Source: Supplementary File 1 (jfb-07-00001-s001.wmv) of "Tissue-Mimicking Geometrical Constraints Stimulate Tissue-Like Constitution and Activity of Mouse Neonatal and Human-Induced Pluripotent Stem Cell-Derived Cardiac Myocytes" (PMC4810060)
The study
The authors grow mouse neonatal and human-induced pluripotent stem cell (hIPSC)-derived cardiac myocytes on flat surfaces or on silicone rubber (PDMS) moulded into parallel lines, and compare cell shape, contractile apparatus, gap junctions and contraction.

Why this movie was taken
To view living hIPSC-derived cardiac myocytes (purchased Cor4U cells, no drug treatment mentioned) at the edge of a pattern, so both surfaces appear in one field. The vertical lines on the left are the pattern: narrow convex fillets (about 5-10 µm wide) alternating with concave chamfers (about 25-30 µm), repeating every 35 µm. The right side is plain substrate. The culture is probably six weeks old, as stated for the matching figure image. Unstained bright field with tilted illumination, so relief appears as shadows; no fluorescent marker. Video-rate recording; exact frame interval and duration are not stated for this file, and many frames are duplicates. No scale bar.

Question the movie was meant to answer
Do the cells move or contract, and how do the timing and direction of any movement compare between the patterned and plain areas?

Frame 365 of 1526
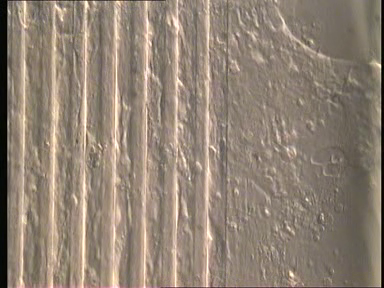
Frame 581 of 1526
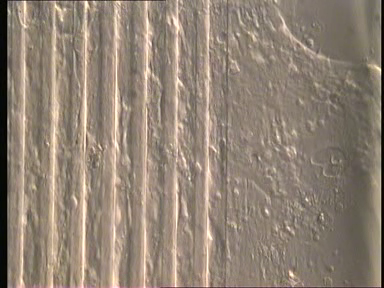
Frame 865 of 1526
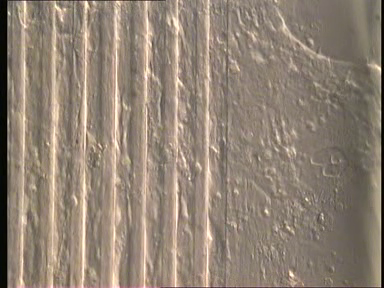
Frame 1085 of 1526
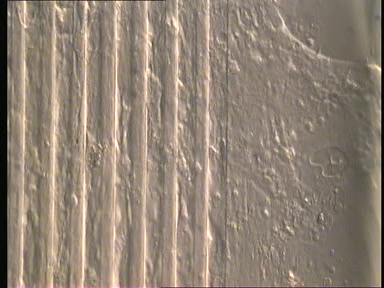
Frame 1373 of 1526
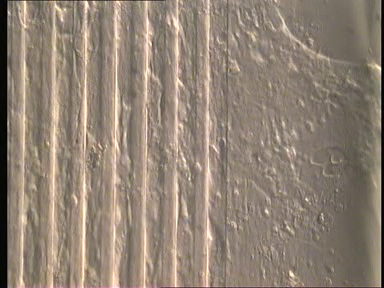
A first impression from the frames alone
The beat interval shortens by about 5% just after the slow pull and then lengthens slightly. Seen: using the noted onsets, the four intervals from 126 to 425 average about 75 frames, the three from 425 to 638 average 71, and the nine from 852 to 1502 average about 72. The shortening appears in the first interval after the pull, whereas the interval ending at 425 was unchanged. Established: stretch can alter pacemaker rate in cardiac cells through stretch-sensitive channels and calcium handling. Inference: the pull may have sped up the pacemaker through mechano-electric feedback, or both may reflect a change in calcium load. One coincidence cannot establish cause, and duplicated or dropped video frames could create a small step in apparent interval.

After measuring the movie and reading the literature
Heartbeat rhythm wanders; link to tug unproven
In one film of human heart cells the beats come about 3% closer together after a single slow local tug, but the rhythm had already drifted by a similar amount with no visible tug, so ordinary wander is the likelier cause and the tug cannot be shown to matter.

The test that would settle this, repeated pulls with true time stamps, cannot be run. There is one pull in one movie, two thirds of the frames are missing, and the density of duplicate frames could not be measured.

Within those limits the rhythm can be timed well. Fitting the shape of each contraction gives onsets to about 0.25 frame, and five patterned and plain regions agree, so the rhythm belongs to the whole visible field.

Part of the first report stands. Intervals average 74.6 frames from 127 to 425 and 71.1 just after. All 15 later intervals are shorter than those four, and the largest fall among 14 sliding windows lies exactly at the pull. On 20 complete intervals the step passes a correlated-noise test at p=0.025. This counts against my reading.

Other parts fail. The first complete interval, 72.4, was omitted and lies within the later range; with it the step is 3.2%. The interval containing the pull was 74.1, already shorter and not unchanged. The later lengthening is within the scatter.

The main evidence for ordinary wander is an earlier change with no visible pull. On complete intervals, two-beat means rose by 2.55 frames, against a largest fall of 2.94. The movie also opens mid-contraction, and fitting its relaxation gives a preceding interval near 67.8, or 66.2 if its time scale is free. That beat fits less well than the others and looks compressed, so the value is approximate, though about six missing frames would be needed to remove the difference. Including it raises p to 0.33.

The pull is real and local. It begins near frame 379 and peaks near 395; the hole rim moves about 2.5 pixels and the printed line and ridges hardly at all. What set it off is unknown.

I put ordinary variability at 78%. Spread here is 2.4%; published hiPSC clusters average 3.0%, and consecutive intervals in hiPSC aggregates are positively correlated. The paper's Figure 4g trace, another recording, also drifts by eye digitisation although called constant. An effect of the pull has about 10%: stretch and release do raise rate in murine cultures, with large variation between preparations, but in the example read the rise was several-fold and over in about 8 seconds. Common cause and video timing have about 6% each; a small pre/post difference in contraction time scale (1.011 vs 0.996) favours timing but does not follow interval.

Seen: a small fall in interval at one pull. Untested: cause and mechanism. Nothing new is established.

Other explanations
(a) The pull speeds the pacemaker by mechano-electric feedback: about 10%. For: the fall is at the pull (above); stretch and release both raise beat rate on average in 25 murine experiments at 5% strain, with large variation between preparations (PMC9541716). Against: in the example read the response was several-fold and over in about 8 s, unlike a 3% shift lasting 15 intervals; almost no displacement reaches the ridges; 1 event; a similar drift occurred without one. The pacemaker site is unknown, so it could lie near the rim or off-field.
(b) Common cause, such as a change of calcium state: about 6%. Untestable in unstained bright field.
(c) Changed video timing or dropped frames: about 6%. For: fitted contraction time scale averages 1.011 before and 0.996 after; onset-to-relaxation shifts about 0.5 frame; the opening beat looks compressed to 0.93. Against: scale does not track interval (r=0.29 next, 0.02 previous), and most variation is in diastole. Not excluded: duplicate density, the reader's own refuting test, could not be measured.
(d) Timing noise alone: excluded (about 0.25 frame; five regions agree).

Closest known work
Nearest: PMC9541716 (opened in part). Murine cultures show fractal beat-rate variability, and stretch and release each raise rate transiently; the authors averaged repeats because of background variability. Same: wandering rhythm, mechanical event. Differs: species, imposed uniform strain, large brief response.
PMC6403385 (opened in part): hiPSC aggregates show positively correlated consecutive intervals and long-range scaling. Same: smooth wander. Differs: electrodes, no pull.
PMC6773847 (opened in part): hiPSC clusters, mean CV 0.030, faster beating. Same: size of variability.
PMC5797104 (opened in part): theory of mechanical pacing; cites about 15 min of periodic probing to entrain. Differs: periodic drive.
PMC5106508 (not opened; abstract): fractal intervals in hiPSC cells.
Left as new: nothing established; only the unproven pairing of one slow local pull with a lasting 3% shift.

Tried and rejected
Spliced or repeated footage: no repeat seen in the frame similarity matrix. Mapping duplicates: only every third frame exists, so duplicate density is unmeasured. Frame-difference peaks every 12 frames look like compression key frames and say nothing on duplicates. Contraction duration as an internal clock: small pre/post shift, no relation to interval. Free time scale for the opening beat: still a short interval (66.2) but an unusual scale and looser validation. Right-rim tracking lost lock near the pull's peak and was not used.

